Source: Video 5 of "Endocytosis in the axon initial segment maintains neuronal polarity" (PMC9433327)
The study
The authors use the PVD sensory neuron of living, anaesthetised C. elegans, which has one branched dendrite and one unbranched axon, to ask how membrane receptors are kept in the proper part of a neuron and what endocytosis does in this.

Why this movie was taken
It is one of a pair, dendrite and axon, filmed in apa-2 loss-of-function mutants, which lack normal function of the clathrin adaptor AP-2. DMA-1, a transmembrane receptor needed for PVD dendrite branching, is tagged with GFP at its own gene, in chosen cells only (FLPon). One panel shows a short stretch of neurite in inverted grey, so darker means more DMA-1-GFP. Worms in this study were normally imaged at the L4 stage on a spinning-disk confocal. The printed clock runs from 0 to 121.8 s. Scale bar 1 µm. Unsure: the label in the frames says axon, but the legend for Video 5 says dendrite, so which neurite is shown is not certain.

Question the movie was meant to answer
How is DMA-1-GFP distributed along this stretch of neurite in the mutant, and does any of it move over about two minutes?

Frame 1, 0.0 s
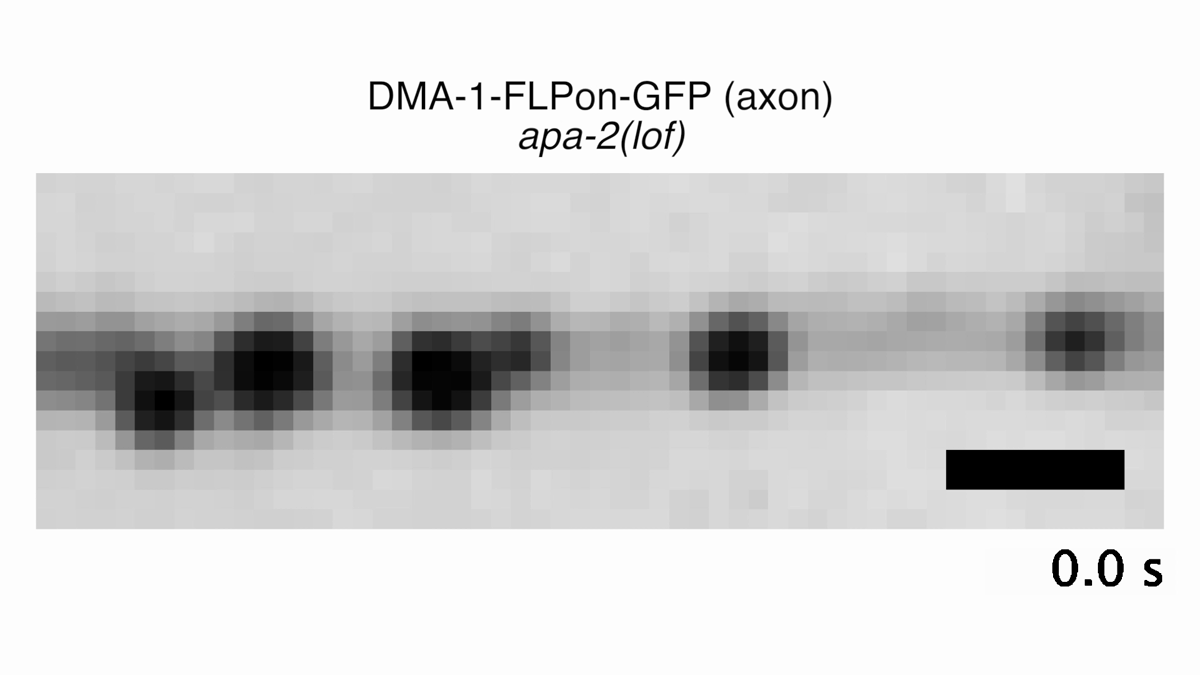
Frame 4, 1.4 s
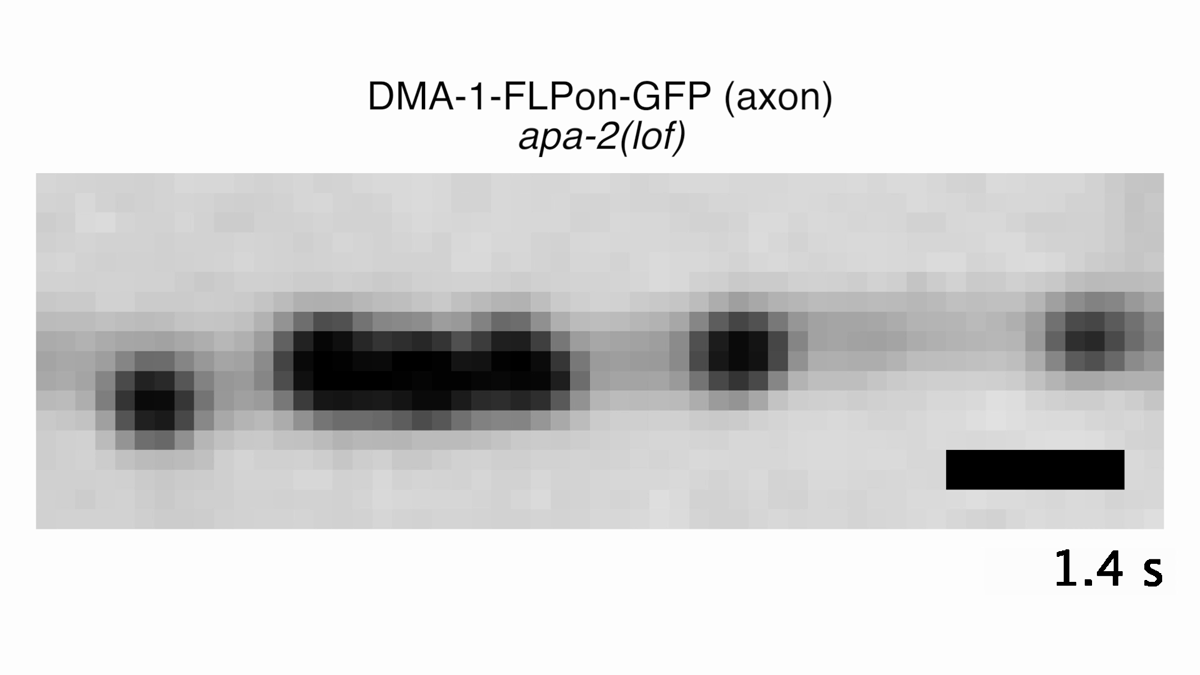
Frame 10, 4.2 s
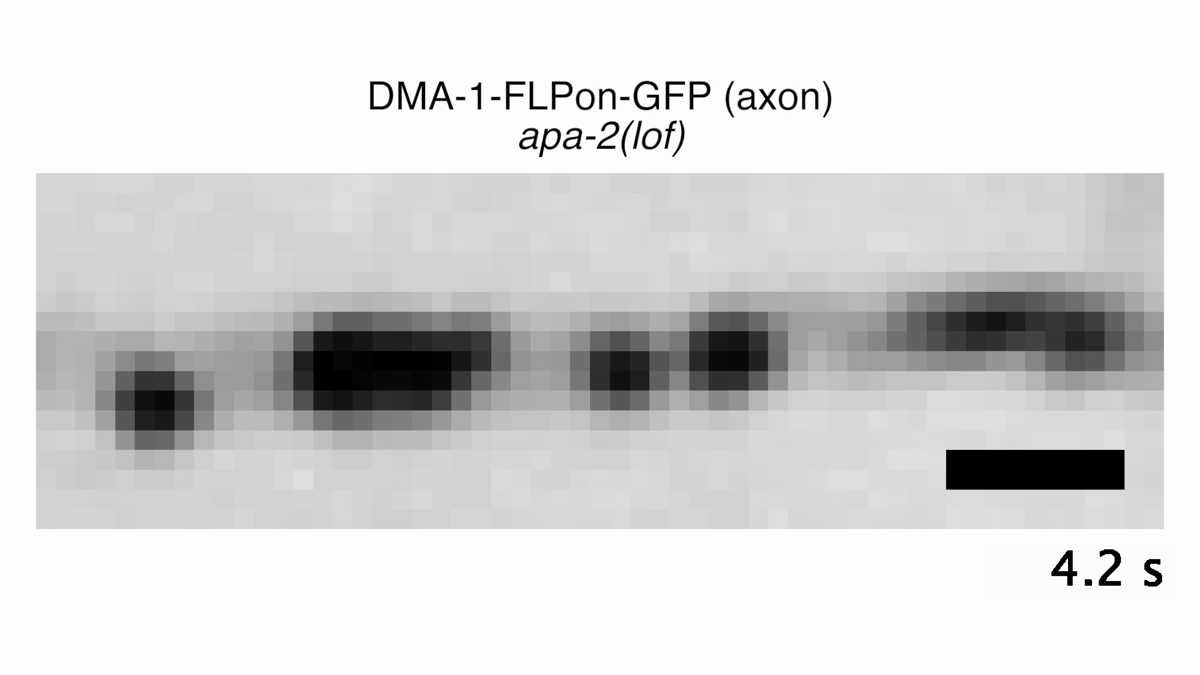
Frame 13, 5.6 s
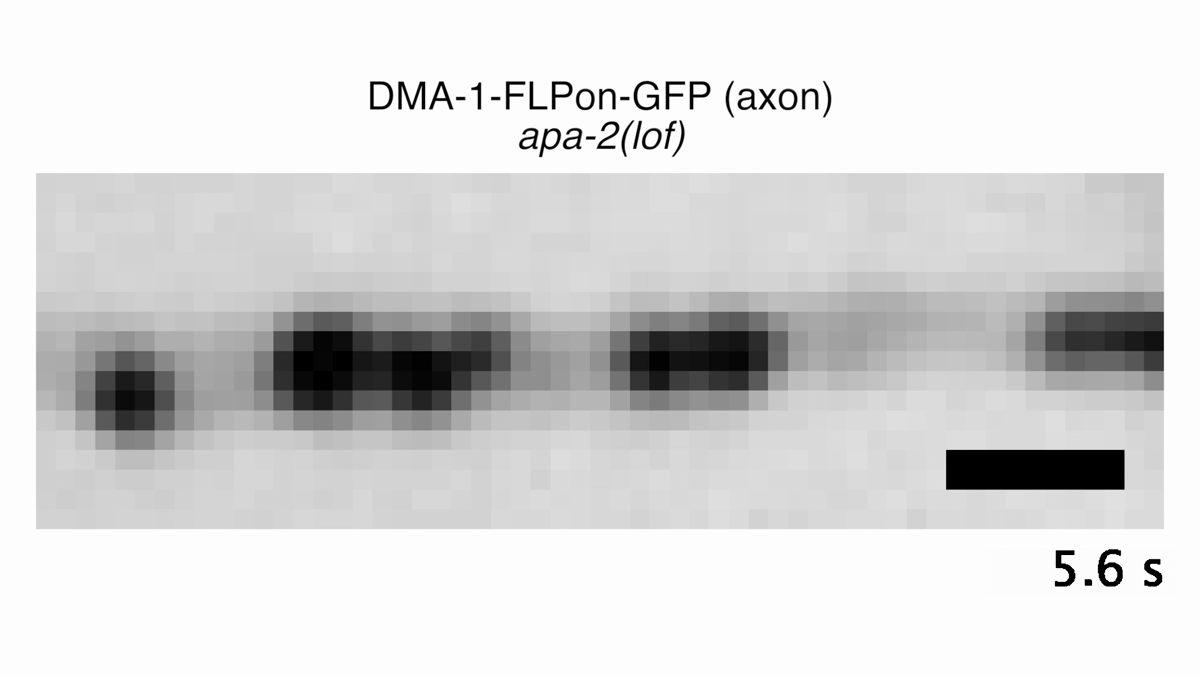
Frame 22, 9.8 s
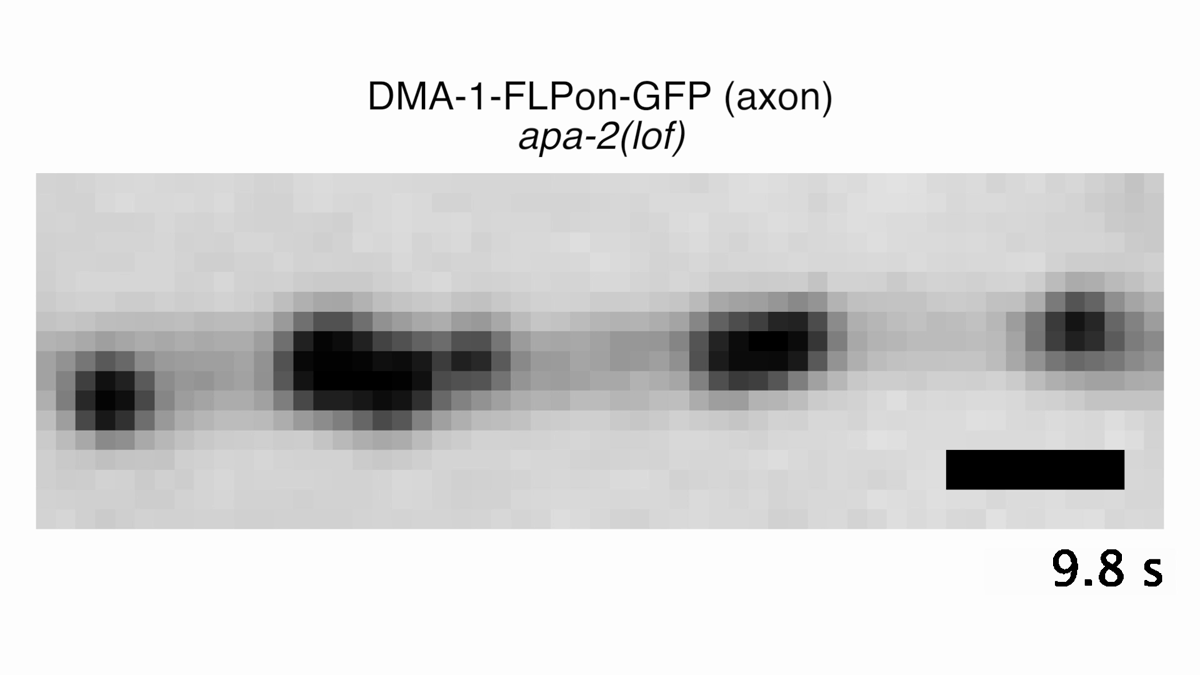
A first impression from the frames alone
Possible branch point at the last punctum, which would support this being the dendrite. Seen: a very faint band appears to run up from the shaft at the last punctum. It is clearest around 12.6, 65.8 and 103.6-106.4 s, and seems to move with the slow tissue drift. The shaft itself appears to bend the other way. DMA-1 at the far edge lies up to about 0.3 µm below the last punctum (16.8, 65.8-77.0 s), and a weak trace remains there late on. The last punctum sits where the two would meet and hardly moves relative to the tissue while carriers pass. Known from the background: the PVD dendrite branches and the axon does not. Inference: this is a branch base, which would help settle the axon/dendrite label conflict from this movie alone. A neighbouring cell edge, a crossing process or out-of-focus fluorescence could also make the band.

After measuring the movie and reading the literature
A faint side branch, as expected of dendrite
The faint band at the right end of this one worm neurite is real and is most likely an ordinary side branch; a kymograph in the paper shows that this stretch was published as dendrite, so the word "axon" in the frames is almost certainly a label swap.

PVD has a richly branched dendrite and, normally, an unbranched axon. The first reader saw a faint band rising from the shaft at the last punctum and proposed a branch base that would settle whether this stretch is axon or dendrite. Two tests the claim needs, a PVD membrane marker and a z-stack, cannot be run on this file.

The band itself is real in this one neurite. It beats every one of 38 control columns in 88 of 88 images, is about 0.5 µm wide and keeps its contrast up to the crop edge. It is not glow, because a darker blob nearby makes no such band, and it is not camera-fixed, because it slides about 0.4 µm leftward. The evidence that it is attached to the shaft is weaker. Puncta at both ends drift the same way at somewhat faster rates, and fine co-movement with the last punctum is low (detrended r 0.23). The shaft lies 0.25-0.3 µm below the last punctum from 72.8 s on, but not at 16.8 s.

Video 1, a wild-type dendrite, shows three such branches. Video 6 shows none, and Video 2 none distinct by eye. A PVD side branch is the best explanation, at about 0.85; out-of-focus tissue is the main rival.

The reader's second step fails as stated. The source paper reports that apa-2 mutants grow aberrant axonal branches (Fig. 3h,i), so in this genotype a branch does not identify a dendrite.

A published figure does. Forty points read from the "dendrite" kymograph of Extended Data Fig. 7a fall on dark pixels of this movie's kymograph 34 times out of 40 at an offset of 30 s, against a base rate of 37%; distant offsets and the mirror image fit far worse. The points were read by eye and not blind. Video 6 says dendrite in its frames but axon in its legend. The in-frame labels of Videos 5 and 6 are therefore almost certainly exchanged, and the legends right.

What remains is ordinary anatomy, matching published DMA-1 patterns (PMC4578882). The open thread, whether DMA-1 rests preferentially at branch bases and does so without AP-2, rests on one likely base here and three in one wild-type animal. An equally dark site away from any branch in Video 1 speaks against it. Nothing about cause was tested. A membrane marker and dwell times at and away from bases would decide it.

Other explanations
1. Out-of-focus process, cell edge or autofluorescence (gut autofluorescence is noted in Fig. 2): also moves with tissue, and the differing rates leave it room. Against: about 0.5 µm wide, no comparable signal well below the shaft, near a punctum. No z data. About 0.11.
2. Aberrant axonal branch on an apa-2 axon: possible in this genotype (Fig. 3h,i), but the kymograph match names the dendrite. About 0.02.
3. Crossing process: rows 16-17 below are clean, but one turning along the shaft is not excluded. About 0.02.
4. Halo of the last punctum: rejected by flat contrast and the brighter-blob control. Under 0.01.
5. Camera or compression artefact: rejected, moves 3.6 px. Under 0.01.

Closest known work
Nearest: PMC9433327 (source; passages and figures opened). Same neuron, branched dendrite and DMA-1; its Video 1 already shows side branches with DMA-1 at their bases. Differs: the band in Video 5 is not pointed out. Left as new: only a correction of the in-frame label, which the legend already implies.
PMC4578882 (opened, passages): DMA-1::GFP on PVD dendritic membranes, vesicles mainly in primary and rarely in higher-order dendrites. Same pattern; transgene, wild type and rab-10/exoc-8, not apa-2.
PMC4669152 (opened, passages): DMA-1::GFP diffuse through the PVD dendrite plus puncta. Same pattern, other genotypes.
PMC7375809 (opened, passages): RAB-11 endosomes at PVD growth cones; cites Rab5 endosomes at fly branch points. Different cargo and question.
PMC7067398 (abstract only): microtubule nucleation at fly dendrite branch points.

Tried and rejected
Punctum halo: the brighter blob makes no band. Camera-fixed artefact: band moves 3.6 px. Fine co-movement as proof of attachment: detrended r 0.23, not decisive. Mid punctum as landmark: -5.7 against -1.9 px/min at 16-32 s; it moves by itself or my tracker switched, not used. Base preference in Video 1: bases dark in 94-100% of images, but only 91st-94th percentile of bins, and an off-branch site is equally dark. Vesicle entry into the branch: none evident, apart from darkening near the shaft after about 105 s when the large blob arrives. Branch as proof of dendrite: rejected, apa-2 axons branch too. Kymograph points were read by eye with the movie kymograph already seen, so that test is not blind; the sharp offset and the mirror control are the safeguards.

